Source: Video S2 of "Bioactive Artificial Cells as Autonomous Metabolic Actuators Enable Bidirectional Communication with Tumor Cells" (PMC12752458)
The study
The authors build artificial cells (ACs), hollow protein-polymer capsules (proteinosomes, spherical, about 15-30 µm), load them with the enzymes lactate oxidase and pyruvate decarboxylase, which act on lactate released by tumour cells, and culture them with 4T1 mouse triple-negative breast cancer cells.

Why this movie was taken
It is live-cell imaging of 4T1 cells cultured with empty (enzyme-free) ACs, the control for a companion movie with enzyme-loaded ACs. Single panel: green overlaid on a grey image that appears to be transmitted light. Green is probably the CellTracker Green used to stain 4T1 cells in the matching confocal figure; the paper does not state the stain for this movie. That figure shows ACs in yellow, but no yellow is seen in the two frames checked. 150 frames; frame interval, total duration and scale are not given, and no clock or scale bar is visible.

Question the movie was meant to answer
How do 4T1 cells behave over time in the presence of ACs that contain no enzymes?

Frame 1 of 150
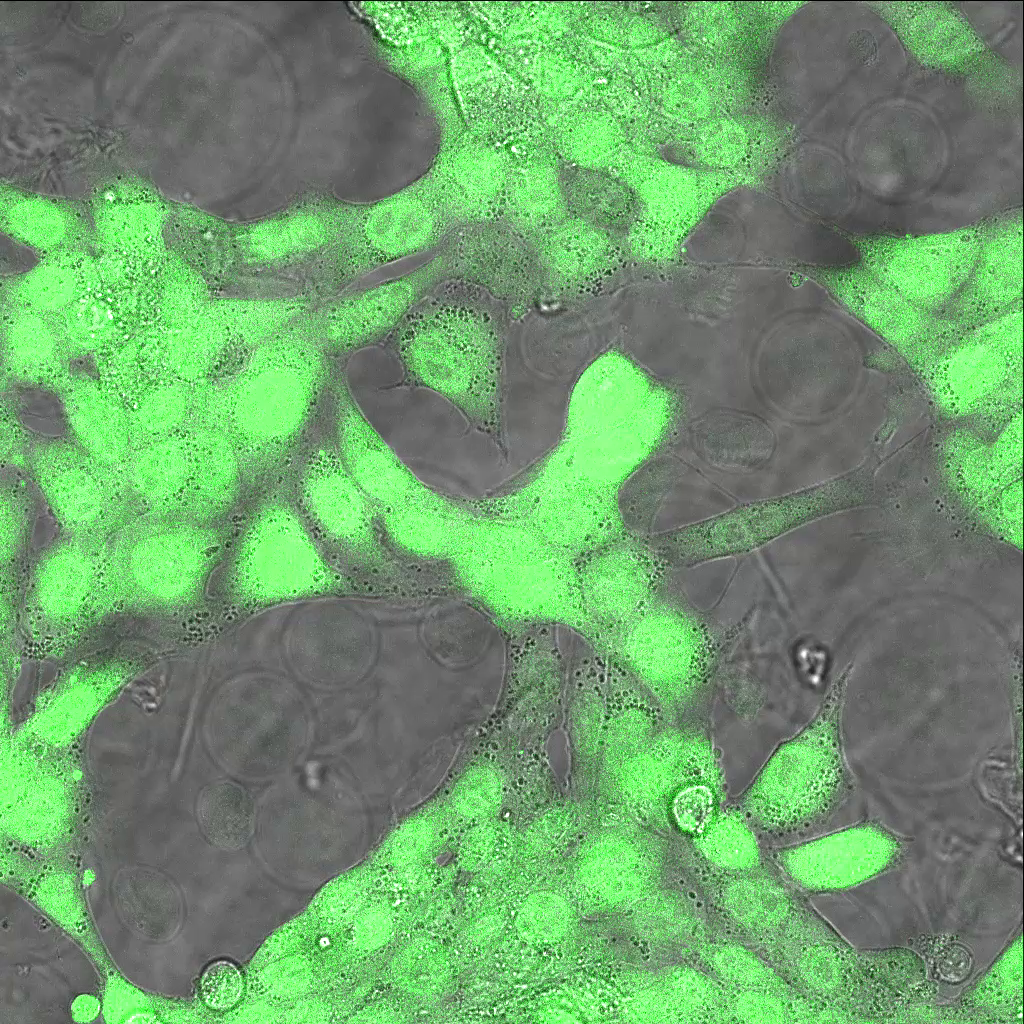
The system is a living sheet of 4T1 mouse breast cancer cells sharing its dish with enzyme-free capsules. 4T1 cells release much lactate and acidify their medium [PMC8428345], while they adhere, migrate and divide. Loaded capsules would act on that lactate through lactate oxidase and pyruvate decarboxylase. These capsules lack both enzymes, so the movie tests what the cells do beside the shells alone.

At the start the culture looks alive and well attached. The cells form broad, branching, crowded bands around cell-free gaps, and many gap margins curve smoothly inward, as expected of adherent cells held under tension. A few cells extend thin processes into the open spaces, suggesting spreading or migration. Faint, unlabelled rings in the gaps are probably the empty capsules; they range from about one to nearly three times the width of a large rounded cell, so they vary widely in size.

The label, probably CellTracker Green, fills cell bodies, consistent with intact membranes holding the dye. Its uneven brightness probably reflects differences in uptake and cell thickness, so it is not a direct measure of health. Many cells carry small dark cytoplasmic granules, perhaps lipid droplets or vacuoles. A few rounded, refractile cells could be dividing, loosely attached or dying; one frame cannot separate these.

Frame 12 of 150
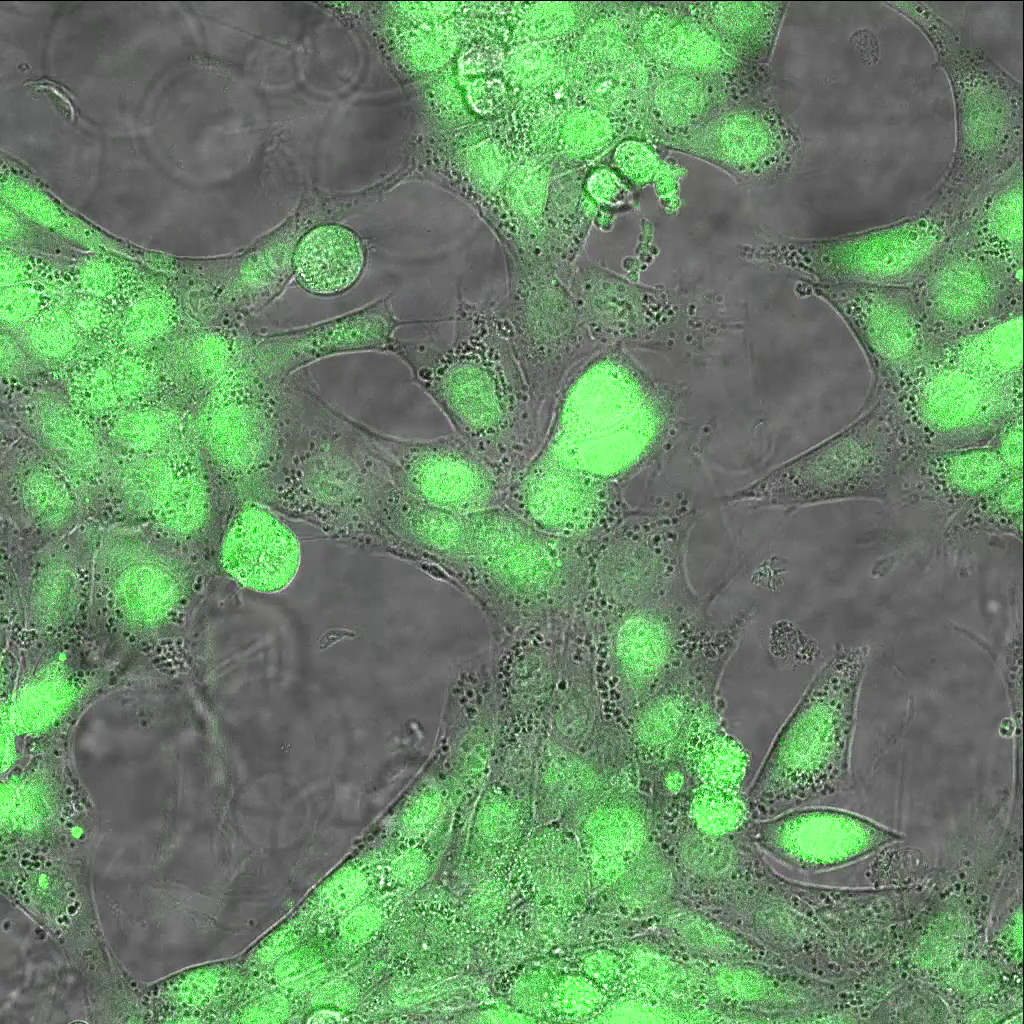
Some 4T1 cells are leaving the spread state and rounding up while the surrounding sheet rearranges, so the culture stays active beside the empty capsules. The cell on the upper bridge loses its distinct nuclear outline, then draws into a smooth, evenly labelled sphere; a triangular cell at a gap margin rounds later and faster. Retained label and the lost nuclear outline fit mitotic entry, when cells loosen adhesions and the actin cortex stiffens, but chromosomes are not visible.

Near the upper crowded band, another large round cell gives way to two small rounded bodies with lobed, beaded material. This could be a blebbing division or apoptotic fragmentation; the shape alone does not settle it.

Neighbouring cells stay attached through thin lamellae as bands loosen and gaps change shape. The sharper granules and fainter capsule rings may partly reflect focus, so they do not establish stress or capsule loss.

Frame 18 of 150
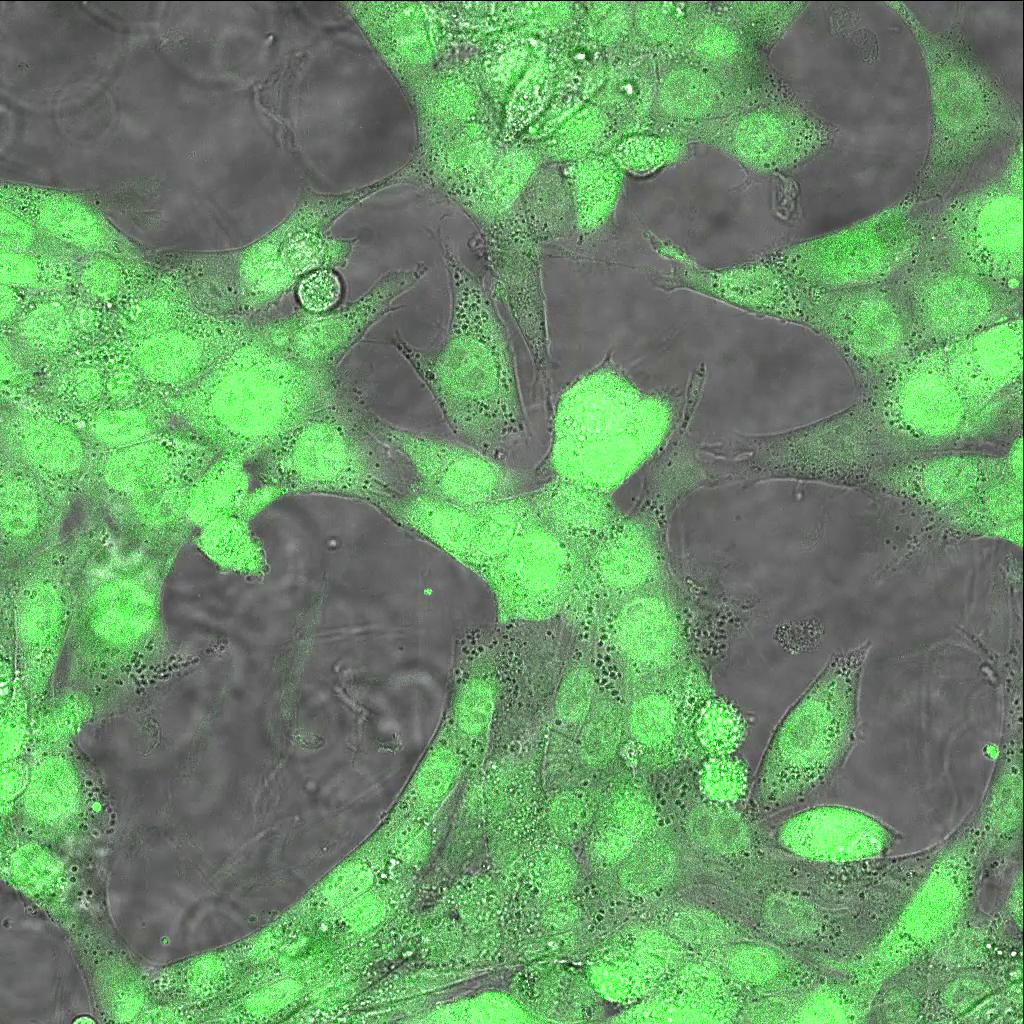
The two rounded 4T1 cells complete division, so the earlier reading of mitotic entry holds. The sphere on the upper bridge becomes two similar spheres within one frame step; the gap-margin cell pinches at its middle at about the same time, as expected when an actomyosin ring drives cytokinesis. Both pairs then turn lobed and irregular for a frame or two, probably because the cortex relaxes unevenly and blebs as adhesions re-form. The margin pair has pulled back against the band, but one upper daughter rounds again after partly flattening, and its fate is open.

The ambiguous pair near the upper crowded band now looks like division rather than apoptotic fragmentation: its lobes disappear, one cell spreads into a wedge, and the other settles against the band.

Not every rounded cell recovers. Two touching cells beside the lower band stay round and beaded throughout, perhaps dying or slow to respread. Proliferation therefore continues beside the empty capsules.

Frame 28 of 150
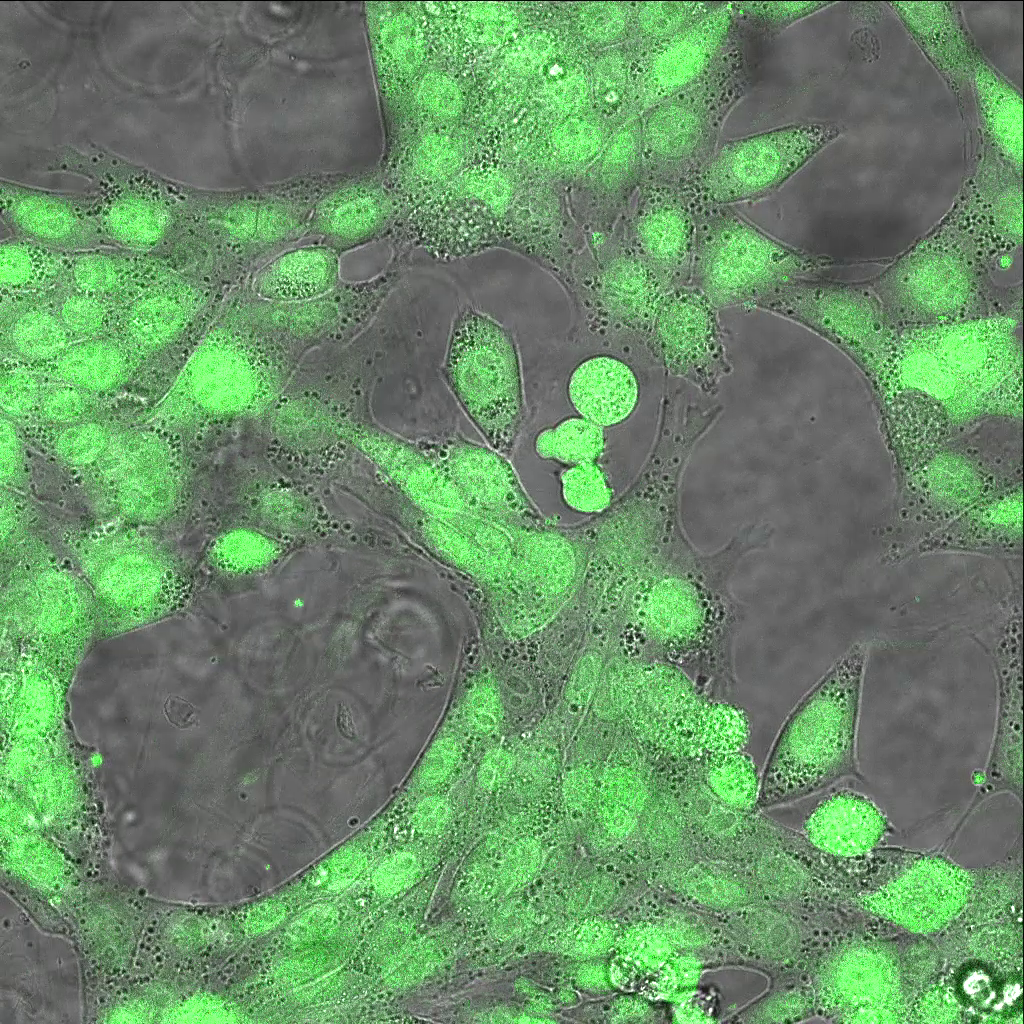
Two neighbouring 4T1 cells are now out of step in rounding and division. The bright lobed mass on the central bridge resolves into two touching spheres; the lower one then splits quickly into two smaller bodies, with a bleb on one, fitting cytokinesis followed by cortical relaxation. Its partner flattens slightly, then becomes a smooth sphere, probably in mitosis, though chromosomes are not resolved. The lens-shaped cell in the lower-right gap rounds more slowly and could be following.

Earlier rounding proves reversible: the upper-bridge daughter whose fate was open loses its refractile edge and spreads along the bridge. One of the beaded pair becomes smoother, so delayed respreading now seems likelier than death for that cell.

The thin bridge between the right-hand gaps gives way and those gaps merge, while cells nearer the centre form a new band, probably through retraction and fresh adhesion. Refractile clumps along the lower edge may be dying cells, so some loss may accompany continued proliferation.

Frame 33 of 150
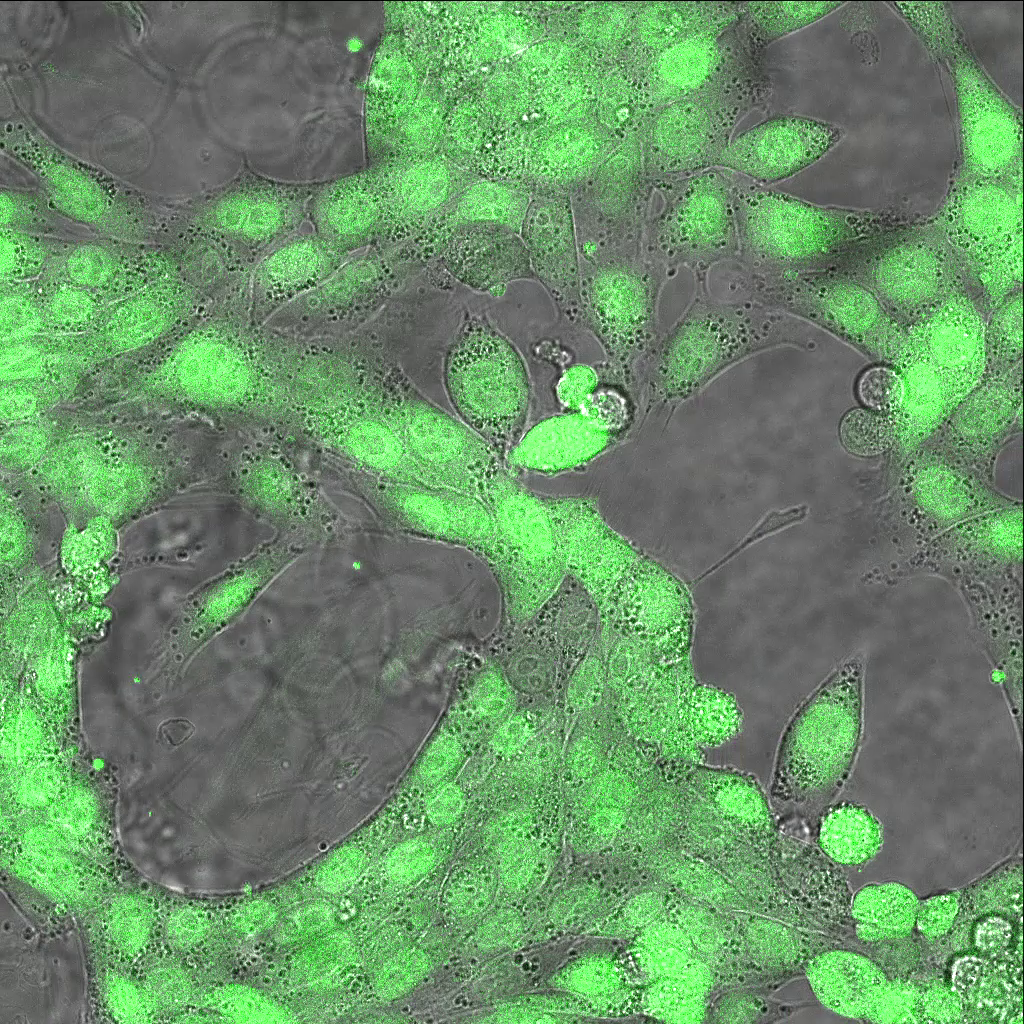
Tension in the 4T1 sheet overcomes one of its attachments: the strand between the central pocket and the right-hand gap holds until the last frame step, then parts. Cells on both sides recoil, thickening below and leaving thin retraction fibres above, as expected when actomyosin-tensed adhesions fail.

On the former central bridge, the two bodies formed at the split bleb, then press together as one smooth, elongated mass. They are probably new daughters in close contact, although their shared border is not resolved and a failed division would look similar. The neighbouring sphere then gives rise to a well-labelled body and an almost unlabelled refractile one, with dark beads nearby. That could be a blebbing division with one daughter lifted out of focus, or death during mitosis.

Elsewhere proliferation continues. A cell at the lower right rounds, then becomes two, and a dim, granular cell beside the right-hand gap does likewise, probably dividing despite its weak label. A cell at the left margin rounds quickly but ends lobed and beaded, its fate open. One member of the old beaded pair has respread.

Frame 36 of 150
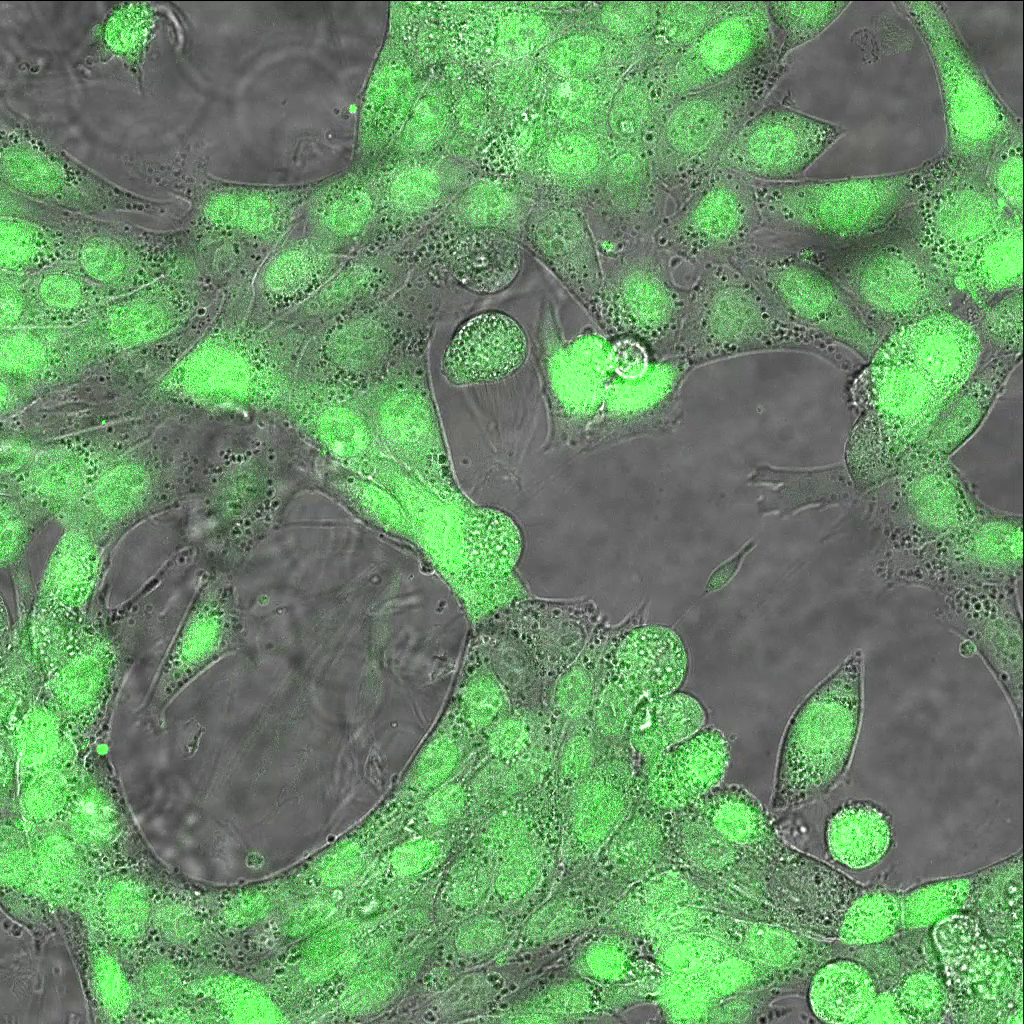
Another mechanical failure reshapes the 4T1 sheet: the junction within the diagonal band parts within one frame step, then its edges settle slowly. Cells on both recoiling ends bulge into domes, fitting release of actomyosin tension, while a thin granular cell still spans the break.

The bright mass beside this band loses its hold there, pulls toward the upper sheet and spreads a fringed lamella. It now shows two well-labelled lobes beneath the refractile body, consistent with living daughters rebuilding adhesion, though one lobe could be the labelled body that stood beside it. Nearby, the spindle-shaped cell loses its nuclear outline and rounds quickly, leaving retraction fibres; mitotic entry is likely, but detachment could contribute.

Recovery continues elsewhere. The beaded cell at the left margin smooths and elongates, so it was probably not dying. The lower-right pair flattens along the gap edge, supporting completed division, while a neighbour rounds up and another sphere stays unchanged.

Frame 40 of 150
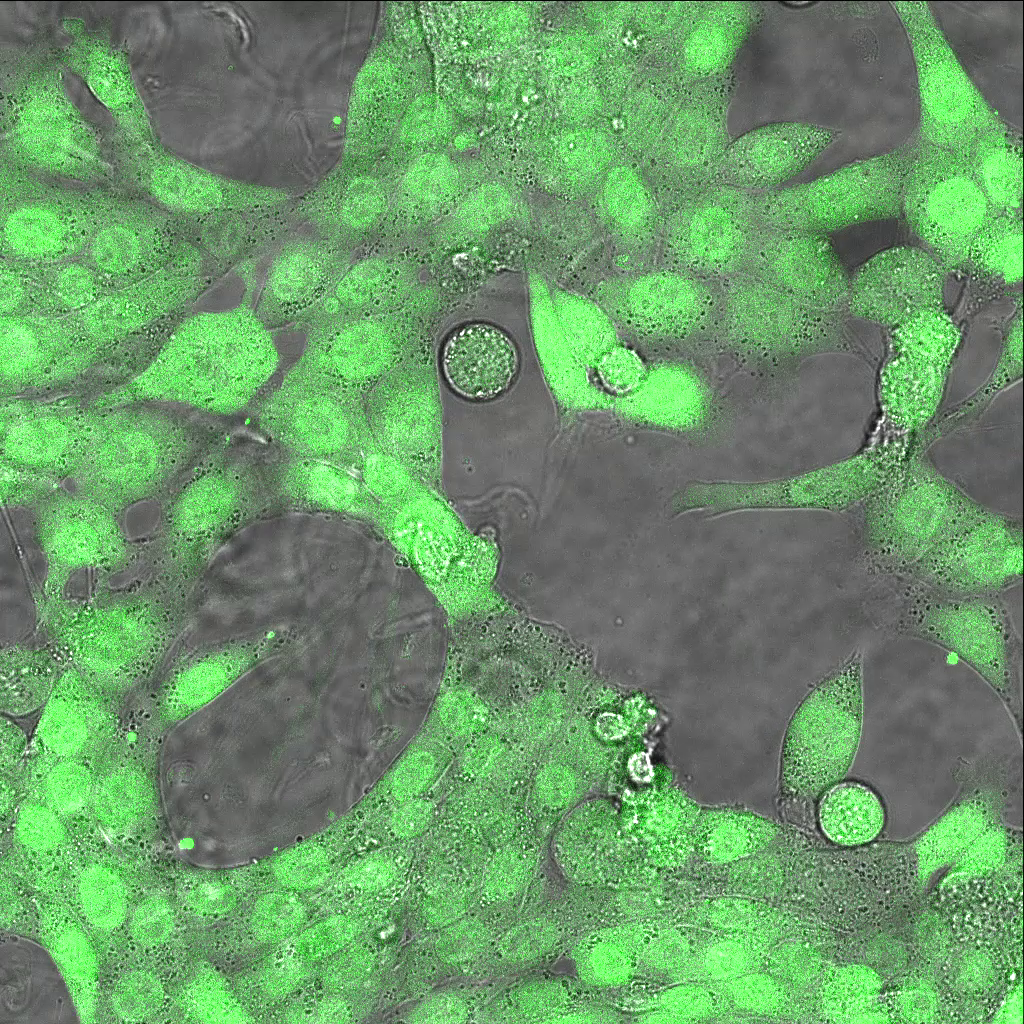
The 4T1 sheet settles after its breaks, with some cells collapsing abruptly while others spread into the gaps. Along the left edge of the large right-hand gap, one domed cell turns small and refractile within one step. A larger neighbour stays whole until frame 38, then erupts into lobes at 39 and two rounded, beaded, still-labelled bodies by 40. Apoptosis or a violently blebbing division could explain this, and two frames cannot separate them. The bright two-lobed mass at the far right also narrows and beads, perhaps through failing adhesion or early death.

Below the central pocket, the bright mass opens into spread cells flanking the refractile body, which regains strong label by frame 39, so a lifted daughter fits better than a dying one. The rounding pocket cell becomes a sphere and stays one, as does the lower-right sphere; mitosis, delay or detachment remains possible.

A cell beneath the beaded mass replaces its ruffled fringe with a long process into the gap, while thin lamellae narrow the left-hand hole. At upper left, a lone cell in the gap reaches back to the margin at frame 39 and joins it by 40, as its neighbours creep into that space.

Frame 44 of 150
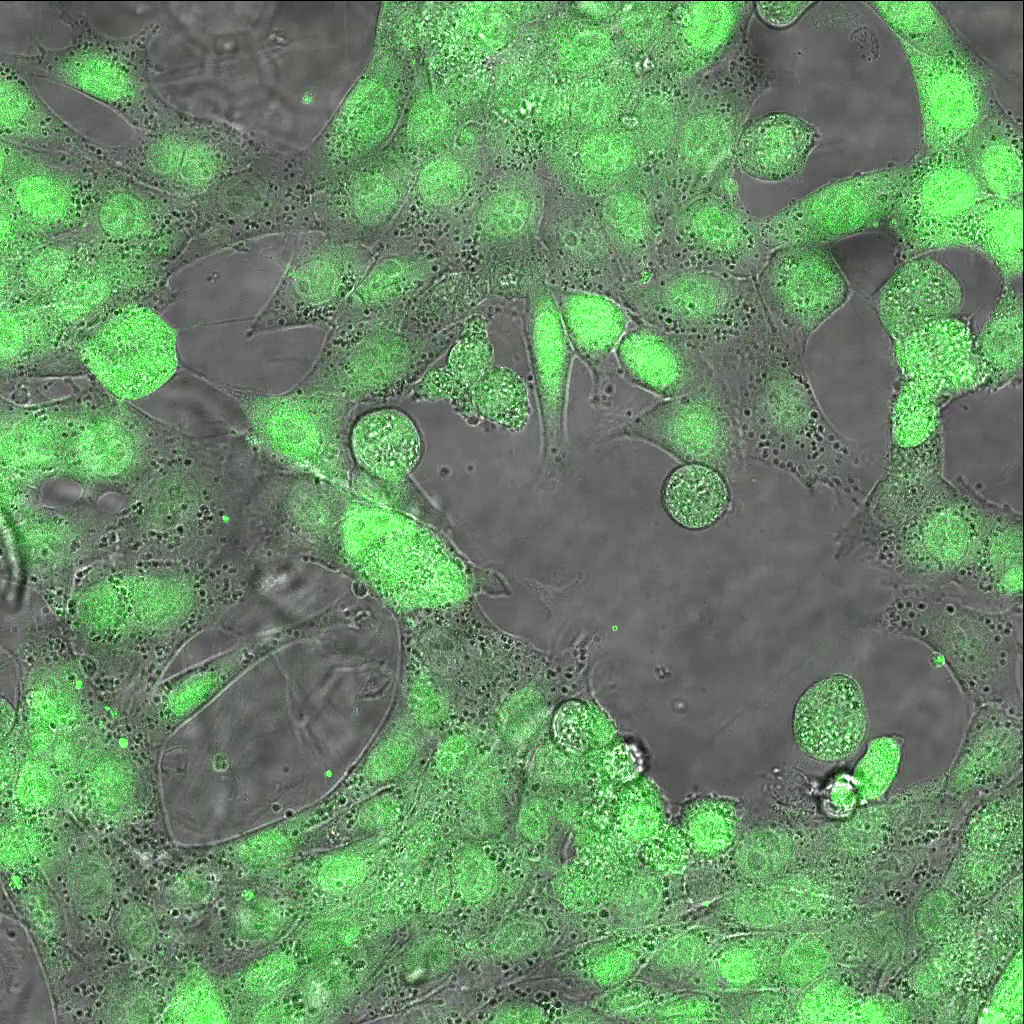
Mitosis now accounts for much of the rounding in the 4T1 sheet, as several held spheres resolve and new ones form. The pocket sphere pinches at its equator by frame 41, becomes two blebbing bodies, then a lobed cluster settling against the margin, so mitosis fits better than detachment. The lower-right sphere also becomes two by frame 43; one body blebs beside debris at 44, so its survival is open.

The cell with the long process retracts it and becomes a sphere within one step, while a cell on the pocket's left margin rounds over about two. The polygonal cell at left contracts, leaving fibres across a widening gap; a faint label-poor band inside may be aligned chromosomes.

In the pocket the bright mass has opened into four separate, well-labelled cells, the earlier refractile body among them, as expected if both spheres on the former central bridge divided and all daughters survived. At the collapsed site on the lower band, two rounded bodies keep label through frame 44. The far-right mass blebs, then keeps label and attachment, weakening the early-death reading. The sheet's late dimming, with sharper granules, probably reflects focus.

